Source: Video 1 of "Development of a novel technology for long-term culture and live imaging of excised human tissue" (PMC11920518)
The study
The authors culture pieces of excised human abdominal skin, delivering medium into the tissue through microneedles, and film cells, fibres and appendages by confocal microscopy.

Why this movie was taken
It is one of several descriptive movies of skin appendages. It films the dermis of unfixed skin, in a field the caption describes as capillary vessels and surrounding smooth muscle cells. The tissue is dye-labelled, with no genetic marker. Caption colours: blue, nuclei (NucBlue); green, cell membrane (CellMask) plus autofluorescence of elastin (strong) and collagen (weak) fibres; red, mitochondria (MitoTracker). Long fibres appear red in the frames, so the caption's channel for fibre autofluorescence may be wrong; other movies in the paper show elastic fibres in red. Single panel. Clock (hh:mm) at upper left runs from 00:00 to 18:50, apparently about 10 min per frame. Scale bar 40 µm.

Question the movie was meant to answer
Can vessels and the cells around them be followed over many hours in excised skin, and what, if anything, changes in their shape, position or labelling?

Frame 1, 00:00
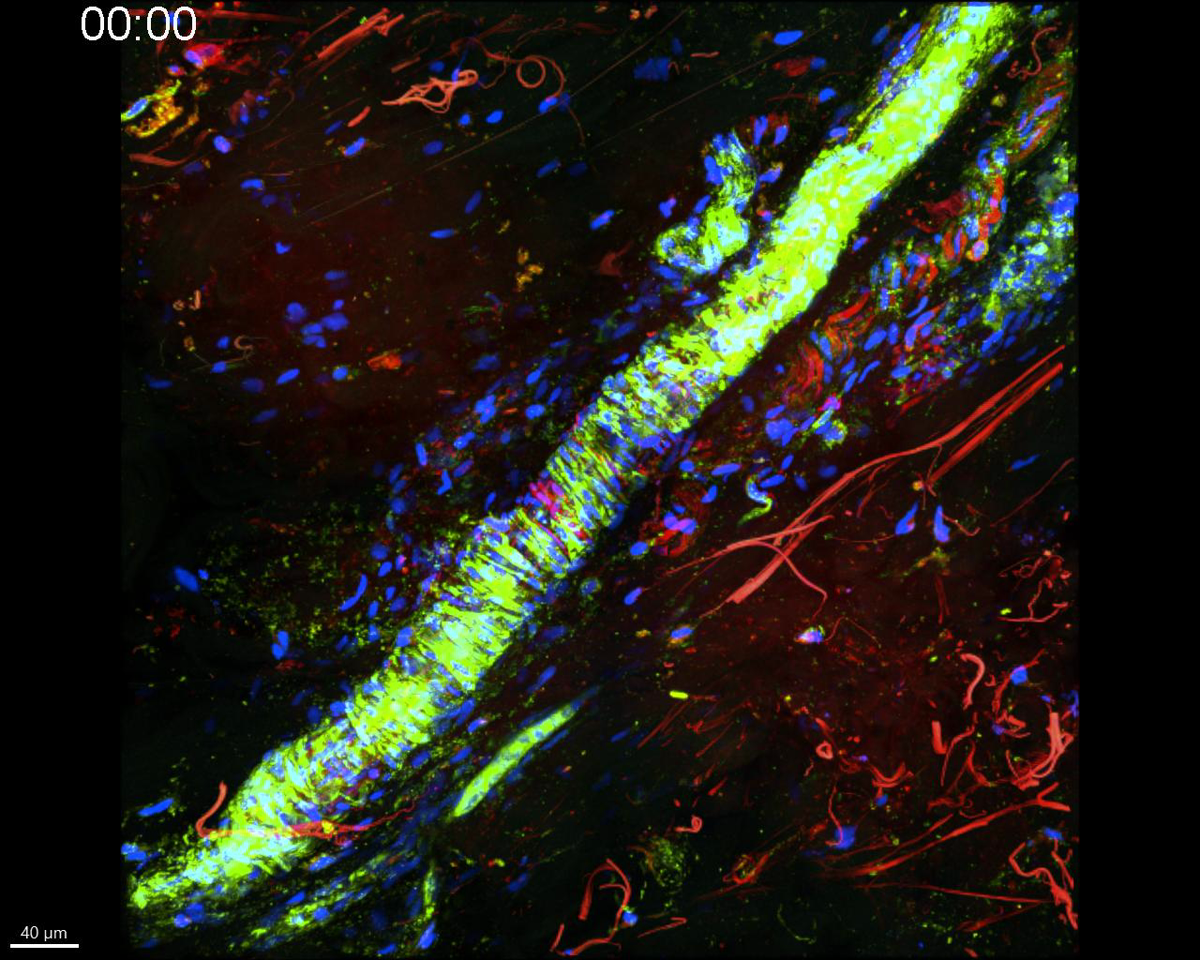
The dermis feeds itself through small vessels, and this field centres on one whose wall cells, along its middle and lower stretch, lie across its axis like stacked hoops. That arrangement, with a width of roughly 50 µm, fits a small arteriole wrapped in circular smooth muscle better than a true capillary; human deep dermis has arterioles with such a muscle coat (PMC4447014). In the body, this muscle sets vessel diameter, and so flow, by contracting in response to pressure, nerves and endothelial signals. Excision removes blood flow and central nerve input, so the experiment asks whether wall and neighbouring cells keep their shape, place and labelling when medium is delivered by microneedles instead.

At the start, the wall is continuous and densely cellular: CellMask outlines closely packed transverse cells, with NucBlue-stained nuclei between the bands. Farther up, CellMask is too bright to resolve single cells, so wall structure there cannot yet be judged. A narrower tube alongside is probably a capillary or other microvessel, and the looped structure nearby may be a branch. Nuclei crowd around the vessel, probably fibroblasts, pericytes and immune cells, and thin out in the surrounding matrix, where straight and curled fibres are probably elastic.

MitoTracker, whose uptake generally depends on mitochondrial membrane potential, is strong in one patch of the wall and in cells beside it. Uneven dye access could also explain this, and fibre autofluorescence may share the channel. One frame cannot establish viability or contractile tone.

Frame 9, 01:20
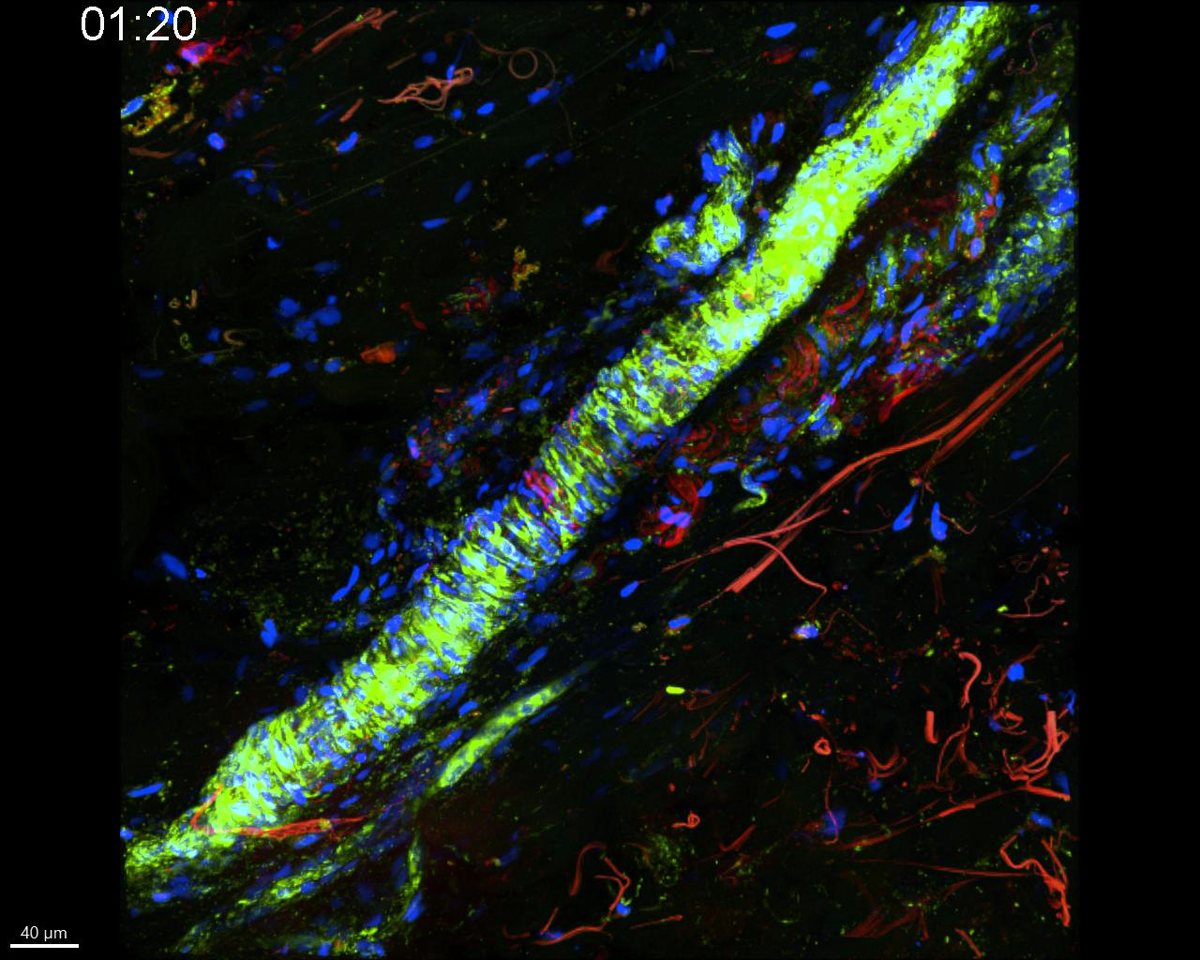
The arteriole keeps its wall through the first 80 minutes while the dermis around it settles unevenly. Its resolvable transverse cells stay packed in hoops, with no clear narrowing along its length. The lower end of the vessel and the neighbouring microvessel move about 15 µm, nuclei beside the upper vessel about 4 µm, and the elastic fibre crossing the lower end only a few micrometres, so the wall slides past its hooked tip. Such slow, local sliding probably reflects swelling or release of tension in the cut tissue; smooth muscle contraction is possible but lacks a matching calibre change.

MitoTracker labelling starts to diverge. The wall patch loses about half its signal and cells beside the vessel dim by varying amounts, while a compact cell cluster on the opposite side, barely visible at the start, acquires a striped MitoTracker pattern. Slow dye arrival or a small depth shift could reveal it. The diffuse haze falls mostly in the first half hour, which could be unbound dye clearing, or bleaching. Elastic fibres dim by up to a third in the same channel, so part of the cellular loss is probably bleaching or washout too and does not show general mitochondrial failure.

In mid-vessel, some wall nuclei now stand out within rounder outlines. As CellMask falls below saturation it reveals detail that was hidden, so this need not mean that muscle cells are loosening.

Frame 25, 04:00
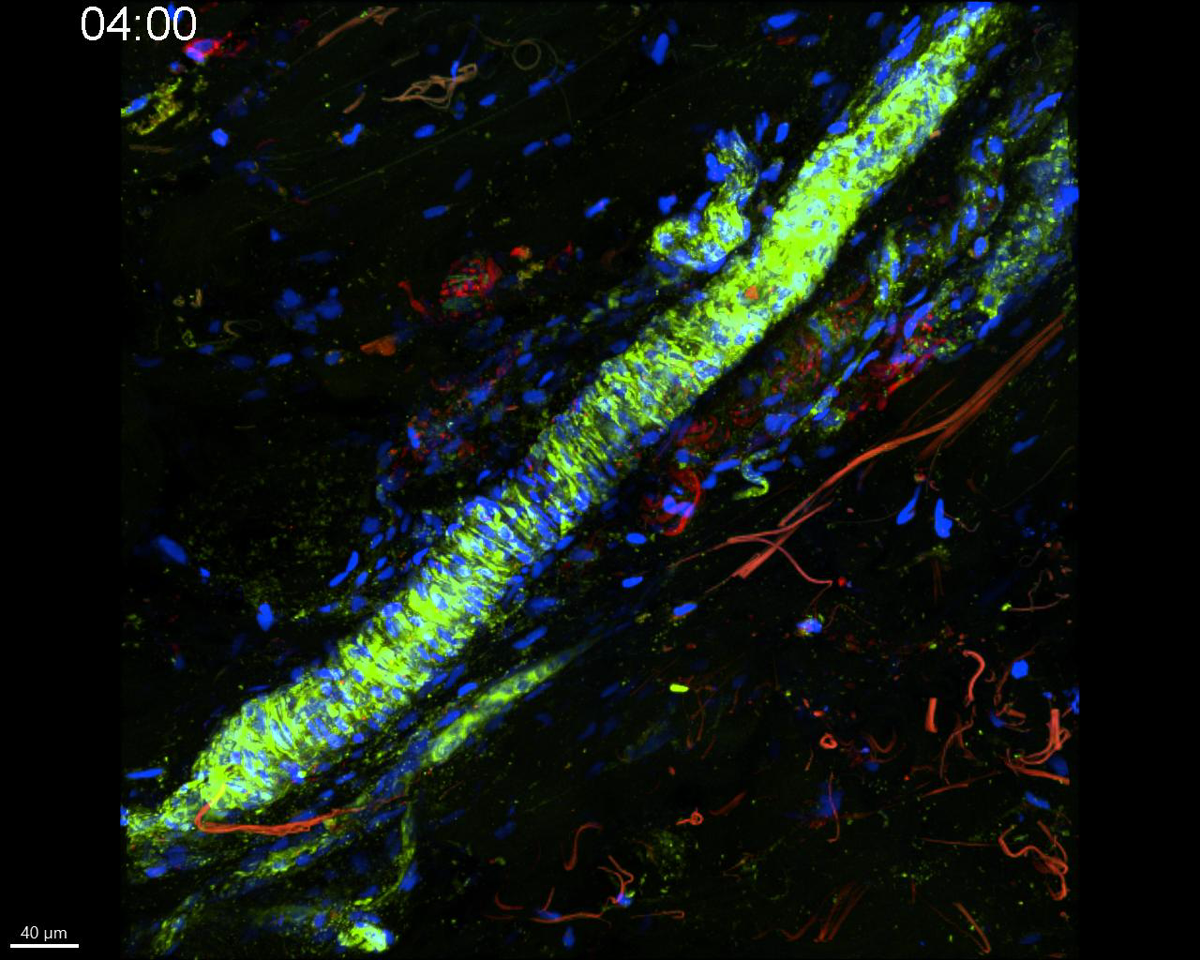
The arteriole wall holds together while the tissue around its lower end keeps creeping. The wall and the neighbouring microvessel shift gradually, by roughly 10-15 µm at most, past the elastic fibre, whose hook is now more exposed. Nuclei beside them move the same way, and the upper vessel barely moves. This regional gradient, without clear narrowing of the vessel, favours slow relaxation or swelling of the cut matrix over vasoconstriction.

MitoTracker labelling diverges further between cells. The mid-wall patch fades steadily and is nearly gone, and cells on the same side as the elastic bundle dim but stay visible, whereas the small cluster on the opposite side brightens and more of it becomes labelled. Several elastic fibres also lose around 40% of their signal in this channel, so bleaching or loss of unbound dye probably explains part of the fading, but it cannot explain the brightening cluster. Wall cells may be losing mitochondrial potential or dye, and tissue creeping in depth could hide one group and reveal another.

The hoops stay closely packed, and upper-wall CellMask is falling below saturation, letting cell outlines show for the first time. Persistent structure shows tissue integrity, not that the muscle can still contract.

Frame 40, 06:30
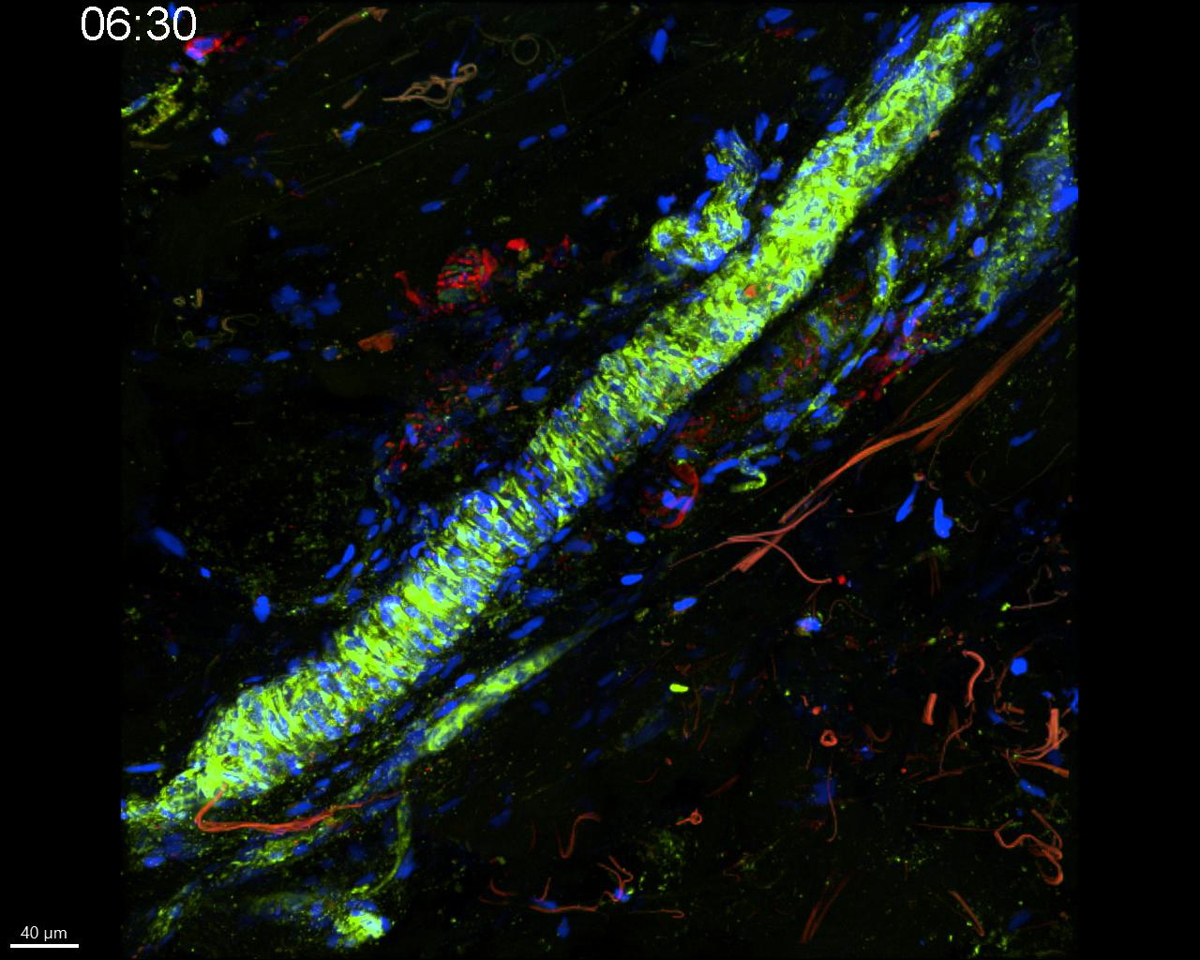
The cut dermis is approaching mechanical rest, while its cells keep diverging in mitochondrial labelling. The lower arteriole, the microvessel and nearby nuclei move together by only about 6 µm, less than in the previous interval, and the hooked elastic fibre still barely shifts. Slowing creep fits viscoelastic relaxation or swelling nearing equilibrium. Beyond the vessel, the end of a forked elastic fibre that first pointed down and then lay flat now begins to curl upward, as an elastic fibre might when tension on it eases; turning in depth could look similar. The wall shows no sustained calibre change, so there is no evidence of active constriction.

MitoTracker signal falls further in the cells flanking the vessel, while the small cluster on the opposite side brightens slightly more. Its cells may be retaining or taking up dye as others lose dye or membrane potential, though depth drift could contribute.

In the upper wall, rounded outlines appear between nuclei as CellMask fades. This stretch was saturated at the start, so the outlines were probably there all along; neither muscle-cell rounding nor dye internalisation is needed to explain them.

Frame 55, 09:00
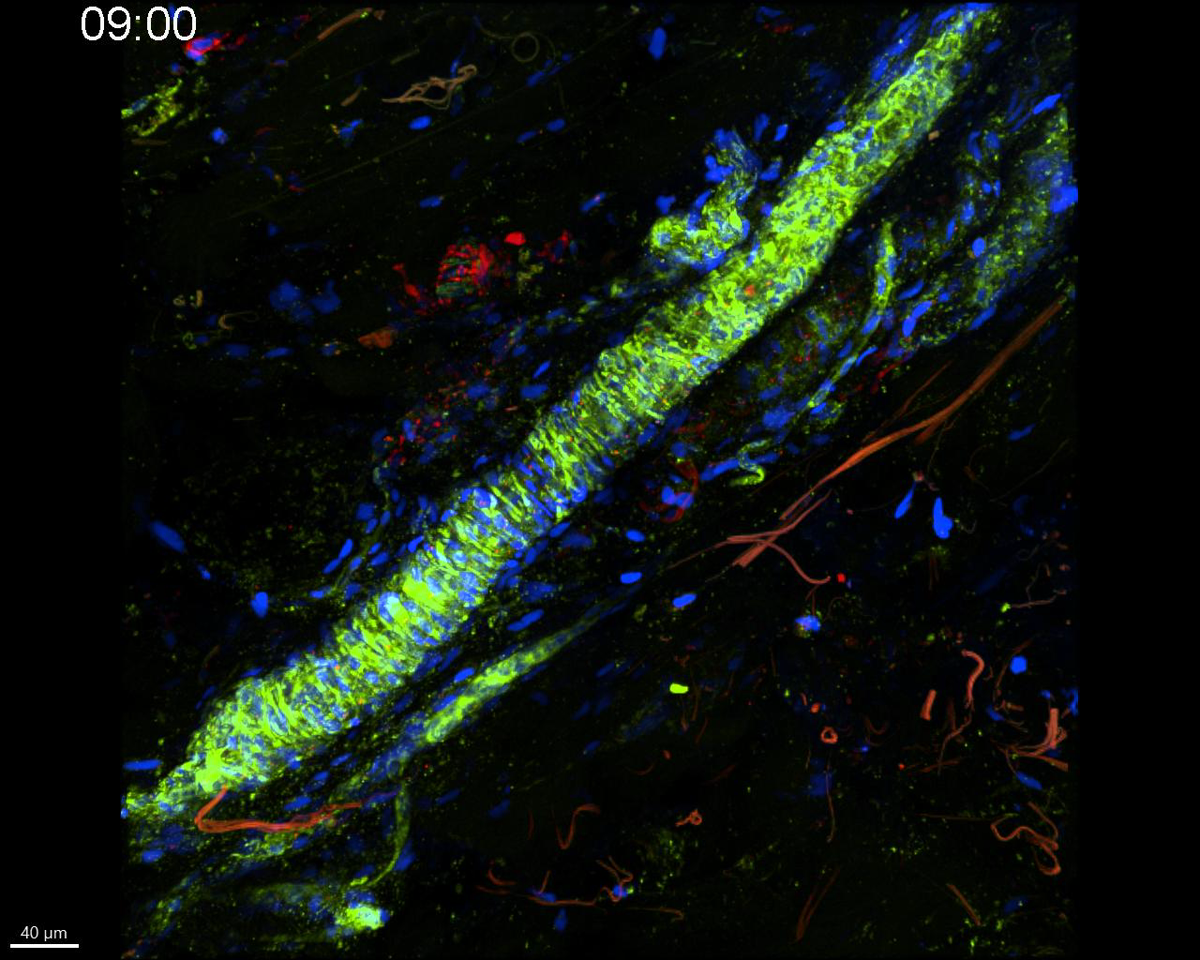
The cut dermis has nearly stopped creeping. The lower arteriole and nearby nuclei shift by only about 4 µm in two and a half hours, roughly half of it shared by distant tissue, with no clear change in calibre, which strengthens the case for passive relaxation or swelling nearing equilibrium. The free end of the forked elastic fibre curls up a little further, again as if tension were easing.

In the upper arteriole, CellMask fades further and a mesh of rounded outlines around nuclei becomes clear. Lower down the transverse hoops persist, though more separate outlines show between them. Because almost none of the upper wall is saturated any longer, this is better read as existing cell borders becoming resolvable than as muscle cells rounding or internalising dye. Some isolated nuclei in the surrounding matrix dim while neighbours stay bright, and a thin tube beside the upper arteriole, probably a microvessel, becomes clearer, so small depth shifts probably contribute.

MitoTracker keeps fading in cells flanking the arteriole, while the opposite cluster stays bright. One cell there looks rounder and more compact, possibly retracting under stress, so its bright labelling need not mean better health.

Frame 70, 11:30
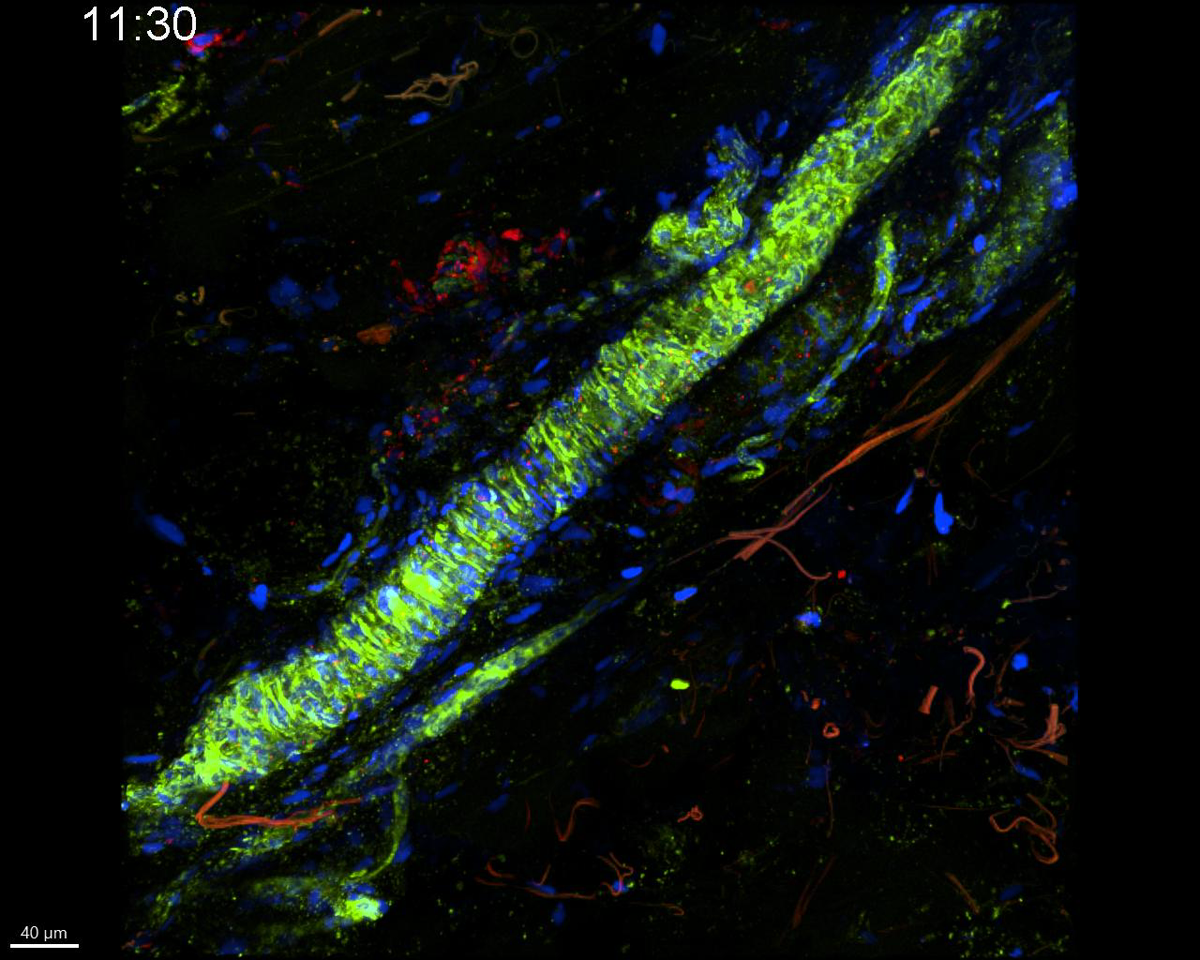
The cut dermis has reached near mechanical rest. What shift remains, about 2-3 µm, is now shared by the lower arteriole, microvessel, elastic fibres and distant nuclei, so it is mostly drift of the whole sample, with little sliding of the vessel past the hooked fibre. The wall keeps its calibre and its transverse hoops, giving no sign of contraction or collapse.

Mitochondrial labelling keeps changing. The cells flanking the arteriole have lost most of their remaining MitoTracker signal. In the opposite cluster, the compact labelled cell gives way to bright, irregular clumps with a less definite outline. Its mitochondria may be clustering or the cell may be breaking down; a slight change in depth could also contribute, so this is not proof of death.

The upper wall's mesh of rounded outlines persists with only subtle further change. Several isolated matrix nuclei dim, possibly from dye loss, bleaching or depth drift, while others stay bright.

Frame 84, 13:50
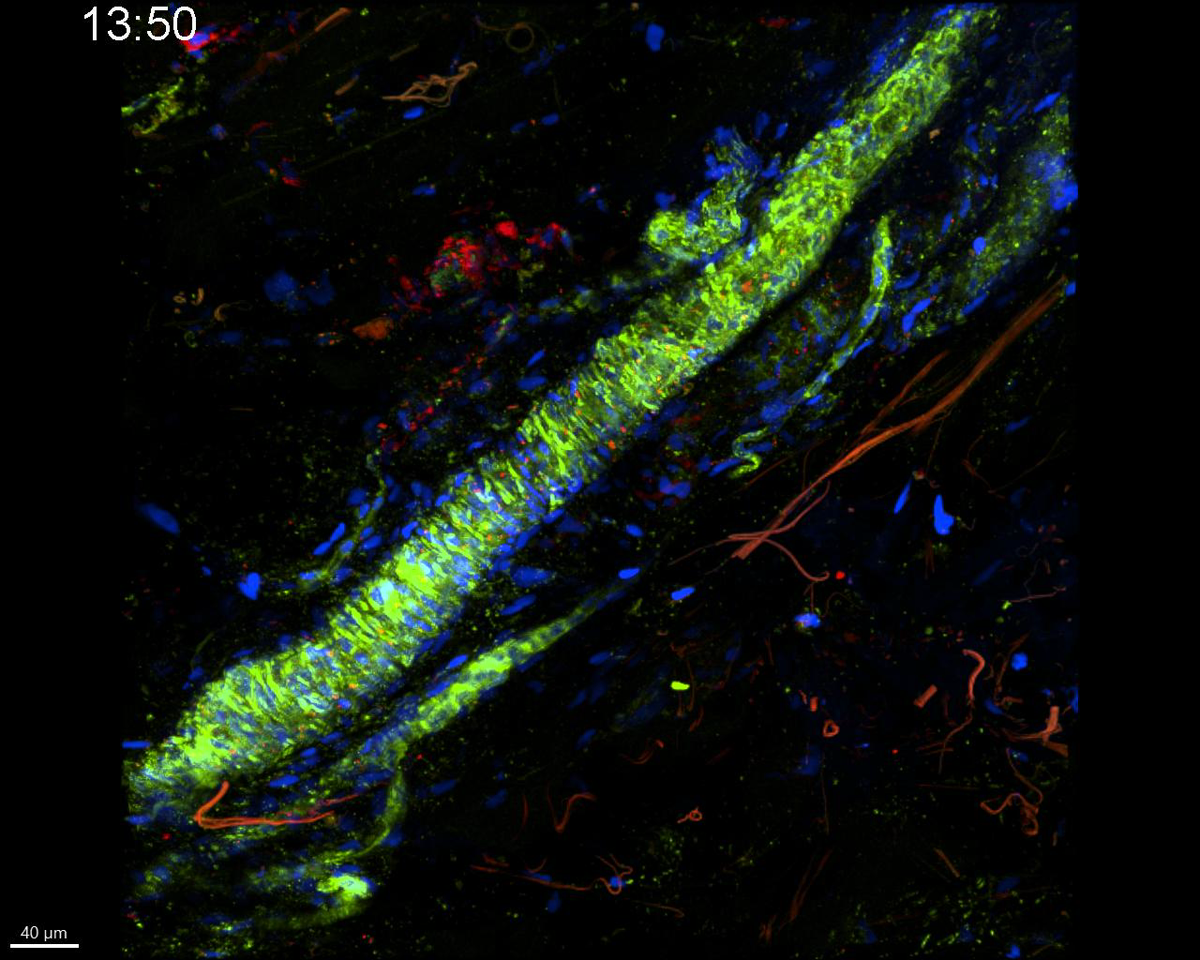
The dermis gives way again: after two nearly still hours, the lower arteriole and nearby nuclei jump together, almost entirely between 13:40 and 13:50. Nuclei by the vessel move roughly 6 µm, the lower wall about 9 µm and the bright tissue beyond its lower end about 15 µm, while the hooked elastic fibre and distant matrix nuclei barely move, so this is not whole-sample drift. The middle of the neighbouring microvessel also stays put, within about 1 µm, so the slip begins around the arteriole's lower end rather than carrying the whole region. The earlier near rest was only a plateau.

Such a sudden local step probably reflects an attachment slipping, stored tension releasing, or a pressure change during medium delivery. The wall shows no clear narrowing and surrounding tissue travels with it, making vasoconstriction a poor explanation.

The wall stays continuous and its hoops persist. Its lower cells change texture in the same step and the microvessel looks broader, most likely because a different depth is now in focus rather than because the cells remodelled. MitoTracker stays bright in the opposite cluster's clumps, with no clear recovery in cells flanking the arteriole.

